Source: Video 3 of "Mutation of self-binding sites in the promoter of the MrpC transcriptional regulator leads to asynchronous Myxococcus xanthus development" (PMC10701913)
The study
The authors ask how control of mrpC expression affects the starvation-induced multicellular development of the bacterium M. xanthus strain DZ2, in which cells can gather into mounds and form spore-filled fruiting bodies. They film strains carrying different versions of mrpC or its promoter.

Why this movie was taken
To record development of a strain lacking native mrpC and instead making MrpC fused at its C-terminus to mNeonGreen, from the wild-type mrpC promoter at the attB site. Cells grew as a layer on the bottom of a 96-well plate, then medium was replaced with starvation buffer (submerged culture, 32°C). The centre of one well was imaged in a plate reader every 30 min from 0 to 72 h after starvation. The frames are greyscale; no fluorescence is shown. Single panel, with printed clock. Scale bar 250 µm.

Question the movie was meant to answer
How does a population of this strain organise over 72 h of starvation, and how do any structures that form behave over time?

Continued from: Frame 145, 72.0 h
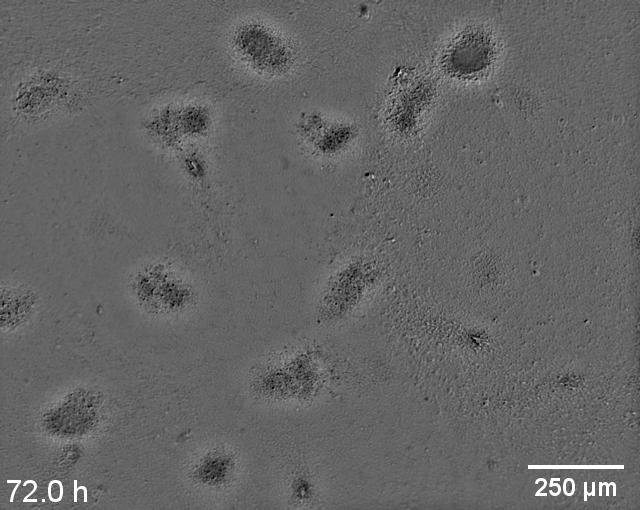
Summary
Starved *M. xanthus* cells glide, adjust how often they reverse, and pile into mounds. In other work this needs MrpC (PMC4320627), here supplied only as the fusion protein. The layer grew slowly grainier but formed no mounds until about 13.5 h, coarsened by 15 h, and formed loose aggregates between 16.5 and 18 h. These rounded into compact mounds by 21 h, while smaller ones faded through about 28 h, probably because their cells glided away. From 25.5 h, surviving mounds became lopsided, with a cohesive head pushing outward from a trail. By 40 h several heads had detached as swarms, leaving stationary remnants. Swarms travelled at up to roughly 50 µm/h, spread, split, regrouped and sometimes turned back, probably through changing cell alignment and reversals; some dispersed for good. They made only short moves after about 55 h, left granular trails by 67.5 h, and made almost no net progress from 68 to 72 h, while the remnants held their positions.

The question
The movie answers this clearly for population behaviour, but only partly for development. The population aggregates (16.5–21 h) and loses its weaker mounds (to 28 h). Many of the rest then break symmetry rather than staying whole (28 h frame) and split into fixed remnants and roaming swarms (40 and 55.5 h). By 67.5–72 h the remnants are unchanged in position, and a few small swarms are nearly stalled. Not every mound behaved this way: the lowest one stayed put and shrank. Among the study's other movies, whose strains are not labelled here, two show mounds that stay whole and in place to 72 h, and one also sheds roaming swarms, which are still rearranging at 72 h. Roaming is therefore not inevitable in this assay, nor peculiar to this movie. The movie cannot show spores, MrpC level or single-cell reversals, and it cannot show whether the fusion causes the roaming; that needs the matched wild-type and other *mrpC* strains. Strain identity itself is likely, not certain.

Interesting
1. Dispersed mounds leave lasting footprints. Faint patches seen at 28 h, including the fading grainier-side mound and one beyond the upper-right remnant, remain in place at 72 h, though some pale by about half. They may be matrix or a few non-motile cells. I am confident they persist, but unsure of their content. Matrix staining, viability dyes and spore counts would test this.

2. Mounds appear to contain two cell populations, one that leaves and one that stays. The stayers may be sporulating or held by matrix; the leavers may have less MrpC, since in wild-type DZ2 MrpC is higher in aggregated than in non-aggregated cells (PMC8844925). The separation is clear, its cause a guess. Imaging the mNeonGreen fusion with a sporulation reporter, and sampling both parts for heat-resistant spores, would test it.

3. Swarms stay cohesive yet reverse net direction, then stall late. This suggests collective polarity that flips and later cancels out or loses its motile cells. Reversal bias is a plausible control, because it drives dispersal of small aggregates in tracked cells (PMC10654071). The turns are well supported; the stall is moderately so, since earlier swarms paused and resumed. Tracking sparse labelled cells at short intervals, beyond 72 h, would separate reversals from lost motility.

